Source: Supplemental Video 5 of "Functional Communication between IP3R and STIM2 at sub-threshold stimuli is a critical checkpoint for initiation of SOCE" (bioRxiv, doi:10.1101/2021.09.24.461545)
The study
The authors use CRISPR/Cas9 to tag the native STIM2 protein with the fluorescent protein mVenus in HEK293 cells (STIM2-KI cells). STIM2 sits in the membrane of the endoplasmic reticulum (ER) and senses the calcium level inside it. They test what controls where STIM2 is found, and how it moves, close to the plasma membrane.

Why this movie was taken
To test whether the activity of IP3 receptors, the calcium release channels of the ER, matters for STIM2. Forskolin (FSK, 5 µM) activates cAMP/PKA signalling, which is known to modulate these channels without raising IP3. The single grey-scale panel shows mVenus-STIM2 in STIM2-KI cells; brighter means more tagged STIM2 signal. Imaging is by TIRF microscopy, which lights only a thin layer next to the coverslip. One frame every 10 s, 31 frames, printed clock 00:00 to 05:00 (min:s). Frames 1-6 are basal (unstimulated); frames 7-31 are with forskolin. No scale bar is visible in the frames supplied.

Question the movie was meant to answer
Does the amount, brightness, arrangement or movement of STIM2 signal near the plasma membrane differ before and after forskolin, and if so, how and when?

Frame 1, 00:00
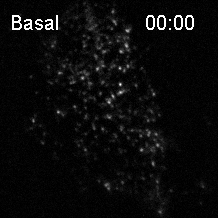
In this unstimulated HEK293 cell, STIM2 is already gathered into many small clusters close to the plasma membrane. The mVenus-STIM2 signal forms discrete puncta of unequal brightness scattered across the cell's footprint, with dimmer, hazier signal between some of them and sparse areas toward the lower part of the cell. Because the tag is on the native protein, overexpression is unlikely to have forced this clustering.

STIM2 spans the ER membrane. Its luminal EF-hand domain binds calcium weakly, so from other work a fraction is active even when stores are nearly full. Active STIM2 extends its cytosolic tail to plasma membrane phosphoinositides and Orai channels, holding itself at ER-plasma membrane junctions and supporting basal calcium entry. The puncta probably mark such junctions, although TIRF shows only nearness to the coverslip, not binding to Orai or calcium flux.

IP3 receptors could influence this pool by draining ER calcium locally, even with the little IP3 present at rest. Forskolin will raise cAMP, and PKA phosphorylation is known to sensitise some IP3 receptor subtypes to that IP3. If their activity matters, STIM2 puncta should change in number, brightness or mobility. One frame cannot show mobility, so the remaining basal frames set the reference.

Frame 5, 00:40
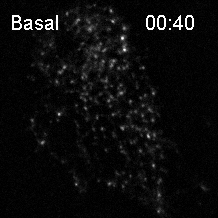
STIM2 near the plasma membrane is in constant turnover at rest: a population of clusters of fairly steady brightness is kept up while many individual clusters come and go. Along the upper right margin of the cell, STIM2 stays concentrated but rearranges between a streak and separate bright puncta, and one bright punctum just inside that margin shows at 00:10 but not at that brightness ten seconds later. Other sites hold STIM2 across most or all of the interval, including an isolated punctum on the sparse side and the cluster at the cell's lower tip.

The baseline is not flat. STIM2 signal in the cell's footprint creeps up by about 15% by 00:40, much of it as dim haze between clusters, so the ER or the cell is probably settling slightly closer to the coverslip before any drug.

The long-lived sites are the better candidates for ER-plasma membrane junctions; the brief ones may be STIM2 in moving ER, so my first note was too broad. Faint strings of signal at 00:30 and 00:40 fit ER tubules. With 10 s between frames, travel cannot be separated from assembly and loss in place, or from ER moving in and out of the TIRF layer. Forskolin's effect must exceed this turnover and this slow rise.

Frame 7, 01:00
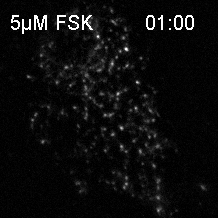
STIM2 has not clearly responded to forskolin in this first treated frame: a similarly dense population of unequal puncta still occupies the cell's footprint, and its rearrangement resembles the basal turnover. STIM2 remains concentrated at several sites, including the lower tip and the far left margin. Elsewhere the reshuffling began before the drug, as a bright punctum on the sparse side at 00:40 had faded by 00:50 while another appeared nearby and was still visible, though dimmer, at 01:00.

Puncta in the upper middle of the cell now line up as beaded strings, probably STIM2 along ER tubules, but a fainter string was there at 00:50. STIM2 signal looks sparser near the top of the cell, although the label hides part of it and one frame cannot establish a loss.

Forskolin activates adenylyl cyclase directly, but cAMP build-up, PKA phosphorylation of IP3 receptors and any local ER calcium loss would probably take longer than this.

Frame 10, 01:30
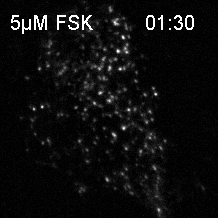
STIM2 is starting to collect more strongly in discrete clusters near the plasma membrane, within about 30 s of forskolin. Compact puncta stand out in the upper half of the cell where dimmer haze and beaded strings were common at 01:00, and cluster contrast across the footprint is now about a third above its basal average, beyond anything in the basal frames. A site at the right margin brightens over each successive frame while staying nearly in place, which fits STIM2 accumulating at a junction better than ER passing through.

Total STIM2 signal also rises, but it was already climbing before the drug, so the sharper clustering is the better sign of a response.

Turnover continues: a bright punctum inside the right margin was lost within ten seconds, and the far left one dimmed. Such uneven changes argue against a uniform illumination shift, though local ER movement toward the coverslip remains possible. Bright clusters near the top show that the sparseness I noted there was temporary.

The likely cause is that cAMP sensitises IP3 receptors to resting IP3, through PKA or, in HEK293 cells, directly [PMC5471599]. The receptors would then leak ER calcium locally, unloading STIM2's EF-hand and favouring its capture at junctions. Calcium itself is not measured here.

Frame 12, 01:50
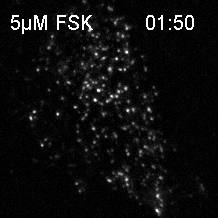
STIM2 is consolidating into discrete clusters near the plasma membrane across much of the cell, a clear gain over the basal state. About 117 bright clusters now occupy the footprint, against 66 to 90 in the basal frames, and individual clusters are brighter as well as more numerous. In three separate places, hazy signal at 01:30 has resolved into separate puncta by 01:40 that persist at 01:50: the patch in the middle of the cell, the strand leading to the lower tip, and the isolated patch at the lower left. This is probably STIM2 moving from mobile ER into junctions. Sharper focus alone would not raise the total signal, which is also up, although ER or cell settling toward the coverslip could; haze remaining at the upper left argues against a purely uniform effect.

Individual clusters are still unstable. The bright right-margin site dims across both intervals, so its earlier brightening was not lasting capture, and the tip cluster flares at 01:40 then weakens. A compact punctum in the upper middle stays bright, having shifted only slightly. Recruitment is therefore a shift in the balance of capture over release, while each site keeps fluctuating. Local ER calcium loss through cAMP-sensitised IP3 receptors is a plausible but unmeasured cause.

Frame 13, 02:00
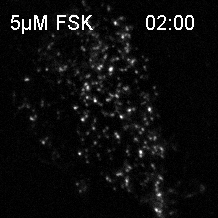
STIM2 holds most of the clustering it gained after forskolin, while the clusters themselves reshuffle. Cluster contrast is still more than half as high again as at rest and about 107 bright clusters remain, only slightly fewer than at 01:50, so the response has levelled off and has not collapsed into basal-like turnover. The gain is uneven: STIM2 slips back a little in the upper part of the cell, where several sharp puncta have dimmed or given way to short strands and haze, but it still accumulates toward the lower tip. The isolated lower-left patch is diffuse again.

STIM2 is being gathered elsewhere: one upper-middle cluster brightens almost in place, and new bright puncta appear at the far left and along the lower left side of the main footprint. Of two neighbouring bright puncta in the middle, one fades while the other holds, so individual sites behave independently. That fits local capture and release at junctions, with the balance tipped toward capture, although ER tubules shifting within the TIRF layer contribute. If cAMP-sensitised IP3 receptors are draining ER calcium, they probably act locally, since the sites do not rise and fall together.

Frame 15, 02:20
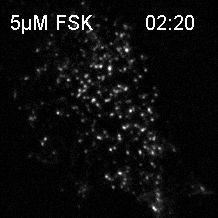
STIM2 keeps exchanging between compact clusters and looser ER-like strands within a clearly enlarged clustered pool after about 80 s of forskolin. Clusters stand out about 60% more strongly than at rest, more than 100 bright ones are present, and total STIM2 signal in the footprint is near half again its basal average, though part of that total rise began before the drug. Some sites retain STIM2: the bright upper-middle cluster, one in the middle, one at the right margin and the lower tip all remain near their earlier positions. These are good candidates for ER-plasma membrane junctions.

Other sites lose it. Bright puncta along the left side of the main footprint at 02:00 fade or vanish, so their recent appearance was not lasting recruitment. Meanwhile a site near the upper right edge brightens. This probably reflects STIM2 redistributing along ER tubules, or those tubules shifting within the TIRF layer.

Puncta look somewhat crisper in the middle again, but the lower-left patch stays diffuse. The reversals at single sites resemble basal turnover, while the size of the clustered pool does not. Enhanced clustering fits IP3-receptor sensitisation by cAMP, but this movie does not test which channel is responsible.

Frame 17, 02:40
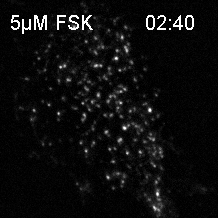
STIM2 continues to trade places among sites, while the larger clustered pool built up after forskolin is maintained at about 100 s. Bright clusters still number about 112, against roughly 80 at rest. The top of the cell dims at 02:40, but the lower part and tip hold about twice the STIM2 signal they had in the basal frames, so the gain has become strongest toward the tip.

The bright upper-middle cluster holds at 02:30 and has largely dispersed by 02:40, so its signal was less durable than it looked. A punctum just above and to its right brightens at 02:30 and persists, and a curved structure in the left-middle also holds across both frames. Other sites retain STIM2 throughout: the neighbouring upper pair, one at the right margin and one in the middle. Several central puncta become dimmer or join short arcs by 02:40, probably STIM2 redistributing along ER tubules or those tubules shifting within the TIRF layer.

Gains and losses side by side show that capture and release are controlled site by site. The pool as a whole is nevertheless enlarged, as local IP3-receptor-driven calcium loss would predict; the lower cell settling closer to the coverslip could add to the regional gain.

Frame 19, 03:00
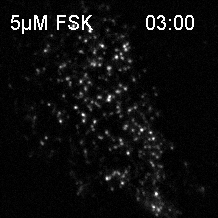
STIM2 is still being redistributed site by site after about two minutes of forskolin, on top of a plateau in which more clusters are occupied, and more brightly, than at rest. Cluster contrast stays some 55-65% above the basal average at 02:50 and 03:00. In the middle of the cell, loose beaded signal condenses into two brighter spots at 02:50; one holds at 03:00 while the other dims. The left-middle arc brightens at its lower end, then resolves into two puncta, probably STIM2 gathering at separate sites along one ER tubule.

The right-margin site fades stepwise and the bright middle one weakens by 03:00, so even sites that held STIM2 for many frames release it. A neighbour of the middle site brightens and persists, and the upper-middle site that emptied at 02:40 regains signal over both intervals in the same place.

Puncta also survive from one frame to the next somewhat more often now than at rest: about 60% of the brightest reappear in place ten seconds later, against about half before forskolin. This suggests that forskolin recruits STIM2 and modestly lengthens its stay at junctions without freezing it. Any ER calcium loss behind this is unmeasured.

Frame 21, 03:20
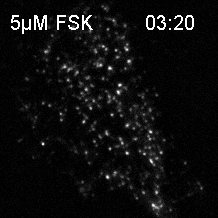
STIM2 keeps cycling through capture and release at individual sites after about 140 s of forskolin, while the forskolin-enlarged pool holds its plateau. A bright central cluster holds at 03:10 and has broken into dim spots by 03:20, while two sites just above and to its right become bright and compact. Lower in the middle, another site flares at 03:10 and partly fades ten seconds later, whereas an upper-middle punctum holds throughout. Junction residence therefore seems to vary widely from site to site under the same drug.

The beaded arc above the lower tip loses most of its STIM2 links by 03:20 but keeps a bright punctum at one end. A faint strand now runs from the tip toward an isolated patch at the lower right, probably an ER tubule entering the TIRF layer. STIM2 can thus stay anchored while the ER around it remodels.

About 110 bright clusters remain, roughly a third more than at rest, with the lower cell still carrying the largest gain. The sustained increase fits continued sensitisation of IP3 receptors by cAMP, with small local calcium losses that would be invisible here.

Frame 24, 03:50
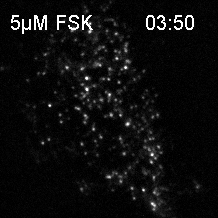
STIM2 is still captured and released site by site after nearly three minutes of forskolin, and the clusters it gathers into now are not the ones that dominated at 03:20. Of the bright central pair, the lower is lost by 03:30 while a tailed cluster beside it brightens; the upper lasts until 03:30 and then fades. The upper-middle punctum I saw holding lasts until 03:40, then dims.

STIM2 gains signal at two sites to their left. One condenses from a hazy patch into a compact punctum between 03:40 and 03:50; the other brightens where a dimmer cluster had already persisted. This probably reflects STIM2 concentrating at pre-existing ER contacts rather than building new ones, though ER moving closer to the coverslip could look the same. A site right of centre holds throughout and ends brighter.

The lower middle loses several puncta and total signal eases slightly, but it stays well above the basal level, with about 100 to 110 bright clusters against roughly 80 at rest. The change of dominant sites therefore happens within an enlarged pool, as expected if cAMP-sensitised IP3 receptors keep STIM2 capture raised while single junctions still empty and refill.

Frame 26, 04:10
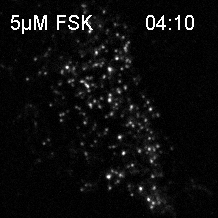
STIM2 is still handed on from site to site after about 190 s of forskolin, with the clustered pool still larger and brighter than at rest. The two bright clusters in the upper left-middle give way to a single brighter one between them at 04:00, which becomes a short strand by 04:10. STIM2 may have converged along one ER tubule and spread again, but loss at one site and gain at another would look the same at this frame interval.

The site right of centre that held STIM2 at 03:50 dims and breaks into small spots, so its gain was temporary. In contrast, the upper-middle site refills stepwise in the place it occupied before, one in the lower middle gains STIM2 almost in place, and the left end of the lower arc becomes a compact, bright cluster.

Puncta look crisper by 04:10, with cluster contrast about 50 to 60% above the basal average, although total signal has eased from its peak. Forskolin has therefore kept more STIM2 concentrated in clusters, and local capture and release, plus ER shifting within the TIRF layer, decide which sites show it.

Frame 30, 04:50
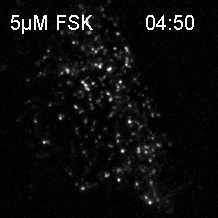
STIM2 repeatedly leaves and returns to some of the same places near the plasma membrane, so occupancy can fluctuate while the ER contact underneath perhaps stays put. Right of centre, small spots at 04:10 become a bright punctum at 04:20, dim at 04:30, then brighten again at 04:40 and remain. A lower-middle site empties at 04:30 and is bright again ten seconds later, and the upper-middle one dims over several frames before recovering by 04:50 at almost the same position it held before. Fading alone is therefore not evidence against a stable junction. ER lifting out of the TIRF layer and settling back, or new clusters arriving by chance, could look similar.

Elsewhere, the left-middle strand shortens to a punctum at 04:30 and then spreads into beads.

After about 230 s of forskolin, the response has weakened but persists: bright clusters fall from about 110 at 04:20 to about 90, and total signal from roughly 40% to 25% above the basal average, while cluster contrast stays more than 40% above it. Partial reversal and bleaching could both contribute. The remaining STIM2 is still more tightly clustered than before the drug.

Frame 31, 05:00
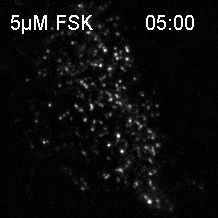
STIM2 ends the movie still exchanging among sites near the plasma membrane, spread somewhat more evenly than ten seconds earlier but more clustered than before forskolin. Several dominant clusters in the upper half weaken, and the far-left one of these largely disperses, while moderate puncta appear nearby, including a pair just inside the upper right margin. The beaded strand at that margin resolves into two compact puncta. In the lower middle, one site brightens, another appears beside it and a third holds; the lower tip also retains STIM2. This probably reflects local capture and release at ER-plasma membrane junctions, or ER shifting within the TIRF layer.

After about four minutes of forskolin, STIM2 remains mobile and its clusters stand out nearly half again as strongly as at rest, with about 100 bright ones against roughly 80. Total signal has fallen back to about 30% above the basal average, part of which was gained before the drug. The response is therefore a lasting shift toward clustering that is past its peak. Whether IP3 receptors cause it needs cells lacking the receptors, untreated cells and ER calcium measurements.

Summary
STIM2 spans the ER membrane and senses luminal calcium with lower affinity than STIM1, so it is partly active at rest and forms constitutive puncta [PMC6267984]. In this HEK293 cell, native mVenus-STIM2 is clustered from 00:00, before any drug. From 00:00 to 00:50 individual clusters appear, fade and rearrange, cluster contrast stays nearly flat, and total signal near the membrane creeps up by about a quarter.

Forskolin is present from 01:00. From 01:10 STIM2 clusters brighten and multiply, reaching a plateau by about 01:40: roughly 110 bright clusters against 81 at rest, with cluster contrast about 55% above basal. The plateau lasts beyond 03:20. By 04:30-05:00 the number has eased to about 96, while contrast remains more than 40% up. Underneath, STIM2 leaves and returns site by site throughout. The likely mechanism is that cAMP, through PKA or directly [PMC5471599], sensitises IP3 receptors to resting IP3; local ER calcium loss then biases STIM2 toward capture at junctions.

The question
Yes: STIM2 signal near the plasma membrane differs after forskolin. It becomes more clustered and brighter, starting within about 10-30 s and levelling off about 40 s after addition. The gain is regional: the lower third and tip roughly double, while the top of the cell gains little. STIM2 is not frozen, but clusters persist somewhat better: among equal numbers of the brightest puncta, about 59% reappear in place after 10 s from 02:00 on, against 48% at rest, and more sites stay occupied for 50 s.

Total signal peaks near 1.5 times the basal average, but its early rise continues the pre-drug creep, so it is weaker evidence than clustering. Sharper focus alone would not raise total signal; settling of the lower cell onto the coverslip might. This is one cell with a short baseline and no untreated control.

IP3 receptor involvement is not tested in this movie. In companion movies of overexpressed YFP-STIM2, forskolin roughly doubles the signal in normal cells and in receptor-null cells given back IP3R1. Receptor-null cells show no rise for about two minutes, then a late one of about 25%. That supports a receptor-dependent response, one cell per condition.

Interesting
First, STIM2 refills fixed places. An upper-middle site brightens by 01:40, empties at 02:40, and is bright again at 03:00-03:40, 04:10 and 04:50, always at almost the same position. Across the cell, the pattern still resembles itself after 160 s, while a slightly displaced copy does not. Durable contacts with changing occupancy explain this best. Immobile IP3 receptors licensed to release calcium sit beside the junctions where STIM1 gathers [PMC5686115], so they could set where STIM2 is captured. Confidence is moderate; faster imaging with a junction marker and tagged IP3 receptors would test it.

Second, the gain is strongest toward the lower tip. Junctions, IP3 receptors or cAMP signalling could be locally enriched there, or the cell may have settled closer to the coverslip, as the slow pre-drug rise hints. Confidence is high for the pattern and low for the cause; a plasma membrane marker and a cAMP sensor would separate these.

Third, the response fades slightly in the last 30-40 s although forskolin is still present. Phosphodiesterases, calcium refilling through STIM2-Orai entry, or bleaching could each do this. Confidence is low; ER calcium imaging and an untreated bleaching control would decide.

